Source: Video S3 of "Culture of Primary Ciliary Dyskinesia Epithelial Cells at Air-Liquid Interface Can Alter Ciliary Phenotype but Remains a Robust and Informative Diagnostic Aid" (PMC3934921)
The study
The authors compare cilia from the noses of people referred for testing for primary ciliary dyskinesia (PCD, an inherited disorder of motile cilia), before and after the cells are regrown at an air-liquid interface. They use high-speed video and electron microscopy.

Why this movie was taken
It shows ciliated nasal epithelium from one subject diagnosed with PCD. It is paired with a later movie of the same subject after culture, so this one is taken to be the fresh nasal brushing before culture (inferred; its caption does not say so). The subject's genotype and ultrastructural defect, and which of the two centres filmed it, are not given. Single panel, unlabelled live cells in transmitted light, grey scale, no fluorescent marker. Strips were imaged at 37°C with a x100 objective; those measured were viewed sideways on. Recorded at 500 frames per second and played at 30; 251 frames, about 0.5 s of real time if no frames were dropped. No scale bar or clock.

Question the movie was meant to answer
How do the cilia of this subject behave, in beat pattern, coordination and extent of movement, along the strip?

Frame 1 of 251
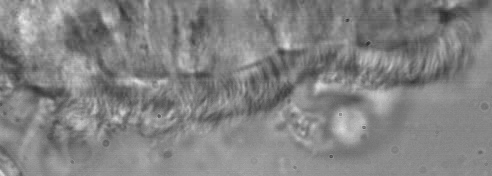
This is a strip of nasal epithelium seen side on: columnar cells stand shoulder to shoulder, and their apical surface, the fine line under the cell bodies, carries a continuous fringe of motile cilia reaching into the medium. In healthy airway each ciliated cell bears a couple of hundred cilia, each built on a 9+2 axoneme. Dynein arms slide its doublets, while nexin links, radial spokes and the central pair turn sliding into a planar bend with a fast forward stroke and a curled recovery. At 37°C this repeats roughly 10-15 times a second, with neighbours slightly out of phase so that waves carry mucus along. Half a second should therefore hold several full cycles, enough to judge whether this subject's cilia are still, stiff, rotating or uncoordinated.

The cells have clearly built cilia, in dense number and of fairly even length, so a failure to make them is not the problem here. Along the middle and far stretch the shafts lie nearly parallel, whereas at the other end they look tangled, perhaps through disorder, tilt or adhering mucus. A rounded body, probably a shed cell, and granular debris sit by the tips. One frame cannot tell beating from stillness.

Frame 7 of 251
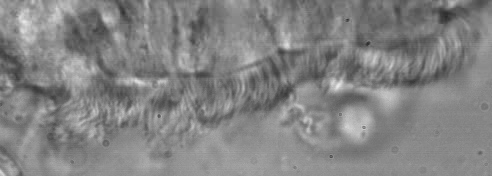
The cilia are motile: within about 12 ms shafts change their angle and curvature while the apical surface they are rooted in stays put, so active bending, not drift of the strip, accounts for it. At least some axonemal dynein must therefore be working, and wholesale immotility is ruled out for these cells.

The clearest movement is beside the rounded body, where a group of cilia tips sweeps steadily toward the far end without reversing. The body and its attached debris shift slightly the same way, probably pushed by the tips or carried by the fluid they drive. At the near end the cilia that looked tangled rearrange and partly comb out, so that disorder is at least partly motion, not simply fixed matting. The far stretch changes much less, keeping its parallel curve.

This uneven activity could mean stiff or poorly coordinated cilia, but 12 ms is only about a sixth of a healthy cycle, so neighbours may just be at different phases.

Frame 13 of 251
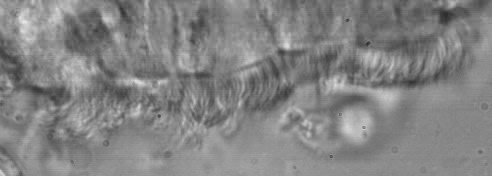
The cilia toward the near end are driving a fast, large-amplitude bend. Long shafts reaching into the medium tilt over within 12 ms, and their tips regroup toward the middle of the strip. Behind them the fringe is left shorter and speckled. Axonemes cannot shorten this fast, so these cilia have probably curled low or swung out of the viewing plane, where they are seen nearly end-on. A sideways recovery stroke or a rotating beat would each do this, and a side view alone cannot separate them.

Beside the rounded body, the cilia stop advancing toward the far end and begin to straighten, so that by the end of the interval long shafts stand out into the medium behind the bright tuft of tips. The body and its attached debris go on toward the far end for about 6 ms, then turn and slip back toward the near end. The one-way sweep noted before therefore looks like half of an oscillation. The far stretch still keeps its parallel curve with only slight movement.

Adjacent stretches thus differ in amplitude as well as phase. This favours regional stiffness or poor coordination over a simple travelling wave, but no full cycle has passed yet.

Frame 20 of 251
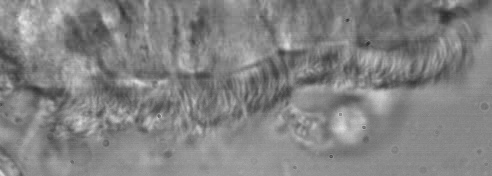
The cilia facing the rounded body make a quick sweep toward the near end. Long, straight shafts standing in the medium swing that way and fold over within about 10 ms, leaving a dense, low band of tips beside the middle tuft where the fringe had been pale. Over the same 14 ms the body and its attached debris slide toward the near end, most of the way in the first few milliseconds, so extended cilia and the fluid they move are probably pushing it. A straight shaft sweeping one way resembles an effective stroke, although a swing out of the viewing plane may also contribute.

Toward the near end, the stretch left short and speckled shows oblique shafts again, and the adjoining tuft spreads into a fuller fringe. The shortening was thus a reversible posture, which supports curling or out-of-plane swing over missing cilia.

The far stretch barely alters, though it is near these active cells. After 38 ms, roughly half a healthy cycle, a phase difference alone explains its near-stillness less well; restricted bending is more likely. The body's back-and-forth path hints at local stirring, but net transport needs longer observation.

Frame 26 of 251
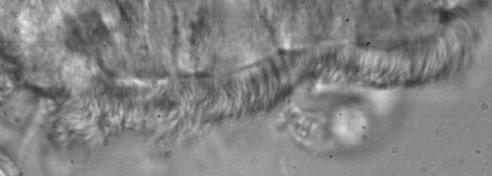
The cilia facing the rounded body are passing through their bend rather than holding the low posture. Their dense band of tips thins over about 6 ms and breaks up. By the end the tips near the middle tuft have drawn back toward the cell surface, leaving a pale notch, and a bright, grainy tuft is appearing beside it on the far side, probably shafts seen partly end-on. Curling toward the far side or leaving the viewing plane would both fit.

The body and its debris pause at the near-end limit of their swing while the band is present, and only begin to edge toward the far end as it breaks up. Their turn therefore coincides with the change in ciliary posture, as expected if the cilia or the fluid they move carry the body.

Between the near end and the middle, tips that had gathered toward the middle swing back toward the near end, mostly within 4-6 ms, leaving shafts oblique and more parallel. Neighbouring axonemes there are therefore reversing roughly together, so some local coordination persists. The far stretch still barely bends after 50 ms, strengthening the case for restricted amplitude there.

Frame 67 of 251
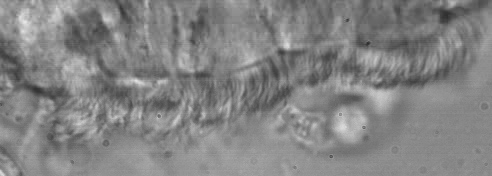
The active cilia are beating rhythmically, but adjoining stretches do not share one rate. Facing the rounded body, they pass through the same sequence of postures and return about every 50 ms, near 20 Hz if no frames were dropped. The near-end cilia come round faster, in about 42 ms, and the middle tuft between them more slowly, in about 54 ms. Neighbouring patches running at different rates cannot hold a fixed phase, so no single wave can be passing along the strip. All three exceed the healthy 10-15 Hz, so slow dynein cycling does not explain the abnormality here.

Within a beat, the cilia facing the body show as a bright tuft that drifts toward the far end for some 24 ms. Straight shafts then stand out behind it and sweep toward the near end within about 10 ms, folding into the low band of tips. The body follows: it drifts toward the far end with the tuft, returns faster with the straight shafts, and ends where it began, with no net transport over this interval.

The far cilia only flex slightly throughout. Phase alone therefore cannot explain their low amplitude. Stiff axonemes, out-of-plane beating or mechanical hindrance remain possible.

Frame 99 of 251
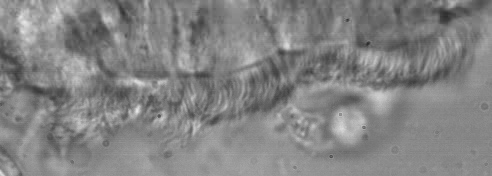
The strip keeps beating in the same pattern for another cycle and a bit. Facing the rounded body, the band of tips gives way to the bright tuft, the tuft moves toward the far end, and a few long shafts then stand almost straight out into the medium before sweeping toward the near end, where the band re-forms after about 50 ms. That repeats the near-20 Hz rate, so the dyneins are cycling fast and steadily. The standing shafts confirm that these cilia are full length and only appear short when bent or out of plane.

The body again swings toward the far end with the tuft and is carried back faster as the straight shafts sweep, with no net displacement over a cycle. Either the strokes cancel or the body is tethered.

In the middle, neighbouring shafts lean toward each other and their tips converge. This happens where the faster near-end group meets the slower middle tuft, so it fits a mismatch in rate, with no need for a fixed difference in direction. The far cilia still only flex. In other work, fast beating with a limited, stiff stroke occurs in a nexin-link defect, CCDC65 (PMC3753302), and DNAH11 defects range from static to hyperkinetic (PMC7690114), but this movie cannot assign a cause.

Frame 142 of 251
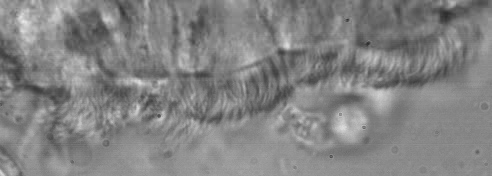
The strip has kept beating for nearly two more cycles, with no sign of slowing, recruitment or loss of cilia. Facing the rounded body, the low band of tips returns after about 50 ms, and the cycle there is uneven. The band breaks up within about 6 ms and the bright tuft then drifts toward the far end for more than 20 ms, whereas the straight shafts sweep toward the near end and fold within about 10 ms. That resembles a fast stroke by extended cilia and a slower return by bent ones. At this scale viscosity dominates, so unequal speed alone moves no fluid; transport requires different shapes on the two strokes, and these do look different. The body reaches its far limit about 18 ms after the band breaks up, then reverses fully as the shafts sweep, so it gains nothing from the asymmetry, perhaps because it is tethered.

The near-end cilia come back to their speckled, curled posture every 42 ms. They do so as the band breaks up at the start of this interval, but about 8 ms before the next break-up. Neighbouring regions are therefore slipping past one another rather than keeping a common rhythm, and the convergence of tips where they meet is a passing coincidence of phase. The far cilia still only flex, so both timing and bend extent are uneven along the strip; the molecular cause remains unresolved.

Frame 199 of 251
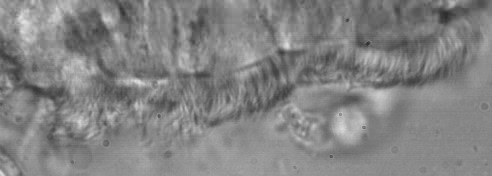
The strip keeps the same state for a little over two more beats. Facing the rounded body, matching postures are about 100 ms apart for two cycles, still near 20 Hz, so the dyneins and their ATP supply show no sign of failing. Each time, the low band clears within about 6 ms and a bright, grainy tuft crosses toward the far end for over 20 ms. Straight shafts then sweep toward the near end and rebuild the band beside the middle tuft within about 10 ms. The tuft is probably cilia seen partly end-on, which suggests an out-of-plane part to their beat.

The body moves with this tuft, then back with the shafts. With negligible inertia, it should turn when the local push reverses, so tips and fluid simply shuttle it, with no net transport.

The near-end cilia meanwhile complete nearly three beats to these two, reaching their speckled posture about 14 ms before the band breaks up in one cycle and later at other points of the beat. The rates are set patch by patch and are not being pulled together. The far cilia still only flex, so reduced amplitude there persists across every beat sampled. Side view cannot separate stiffness from beating toward the viewer.

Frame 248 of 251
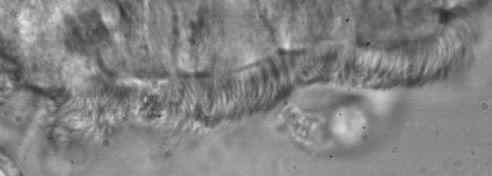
The strip ends in the state it has held throughout. Facing the rounded body, the same low band of tips returns after about 50 ms. The band clears within about 6 ms, and the pale gap persists for more than 20 ms while the end-on tuft drifts toward the far end. Long shafts then straighten beside the middle tuft and sweep toward the near end, and a dense band is back within about 10 ms. The posture is thus held or slowly shifted between two quick movements, with cilia probably curled or out of plane.

The body shifts with the tuft and returns with the shafts, with no net displacement. The near-end cilia reach their speckled posture some 12 ms after the band breaks up at the start of this interval, a few milliseconds after the next break-up, and just before the last, so they keep overtaking the cilia facing the body. Convergence of tips in the middle therefore drifts through the neighbours' cycle and does not show shared timing.

Overall, full-length cilia beat fast and rhythmically within patches, but patches differ in rate, the far stretch bends little and net clearance is not evident here. Because inflammation or brushing damage can also disturb the beat, regrowing the cells would help separate secondary effects from an inherited defect.

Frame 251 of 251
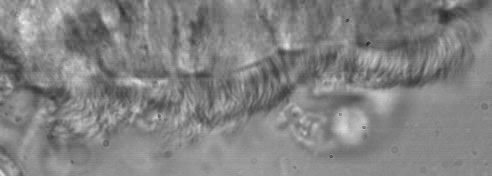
The cilia facing the rounded body start another cycle, and the movie ends partway through it. Within 6 ms their dense low band pales from the side of the middle tuft, then breaks into a bright, grainy patch whose tips reach slightly further toward the body. The patch appears where the band dissolves, so the same cilia are probably turning partly end-on. This favours an out-of-plane swing over a simple fluid gap, although a sharp curl is not excluded. The body and its debris begin to shift slightly toward the far end, in keeping with the tips or the fluid they move pushing it.

Toward the near end, a dark, speckled cluster opens into paler, oblique shafts over the same few milliseconds, so these cilia are also changing posture quickly. The far cilia keep their parallel curve, even while their neighbours change posture this fast. The final frames therefore support regional restriction of visible bending, without distinguishing stiffness from beating toward the viewer.

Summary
These nasal epithelial cells carry a dense fringe of long cilia that beat fast and regularly within patches, but at different rates and extents along the strip. Axonemal dyneins slide the doublets, and the structures that restrain sliding turn it into bending. Near-end cilia repeat about every 42 ms (23-24 Hz), the middle tuft about every 54 ms (18 Hz), and cilia facing the rounded body every 50 ms (20 Hz), if no frames were dropped. The body keeps that last rhythm: nine even cycles between frames 10 and 234.

In each cycle the cilia facing the body lose their low, dense band of tips within about 6 ms and appear as a bright tuft, probably partly end-on, drifting toward the far end for over 20 ms. Straight, full-length shafts then sweep toward the near end within about 10 ms and fold into the band again. The body moves toward the far end with the tuft and returns faster with the shafts, with no visible net displacement over 0.5 s. Far cilia only flex. Rate shows no sign of failing, so the dyneins and their ATP supply hold up throughout.

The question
The movie answers this partly. The cilia are motile and fast; healthy nasal cilia average about 10-13 Hz (PMC7545929). Coordination holds within a patch but not between patches: over about 0.4 s the near-end cilia gain some 1.4 cycles on those facing the body, and the middle tuft loses about 0.8. A single wave along the whole strip is therefore excluded for this half second. Extent also differs: postures change widely at the near end and facing the body, while far tips shift by only about a twentieth of the fringe depth, with a weak, irregular rhythm. The stretch of the middle tuft nearest the body flexes about as little, though regularly.

Stroke shape is less certain, because a single side view cannot separate stiff bending from out-of-plane or rotating beating. The movie alone cannot identify the inherited defect or exclude secondary damage; healthy samples also contain some dyskinetic edges (PMC7545929). In the paired movie after culture, described as static, the cilia show only slow jitter shared with the tissue and no clear beat.

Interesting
1. The body oscillates at the beat rate without advancing, although the sweep by straight shafts is faster than the return. The strokes may nearly cancel, or the body may be tethered. The lack of displacement is clear; its cause is not. Tracking free beads beside the same cilia would separate these.

2. The far cilia bend little while their neighbours beat widely. This could mean a local difference in axonemal stiffness, a different beat plane, or mucus loading, and part of the flexing may be passive, driven by neighbours' flow. I am confident of the difference in visible motion, not its cause. Filming from above, washing off mucus, and staining for DNAH11, other dynein arms and nexin-link proteins would help.

3. Adjoining patches beat at different rates, and tips converge where the fast and slow groups meet. The difference in rate is measured; its reason is a guess, such as weak hydrodynamic coupling between cells, unequal calcium or cAMP, or misaligned beat directions. Top-view phase mapping with basal-foot orientation in electron microscopy would test it.

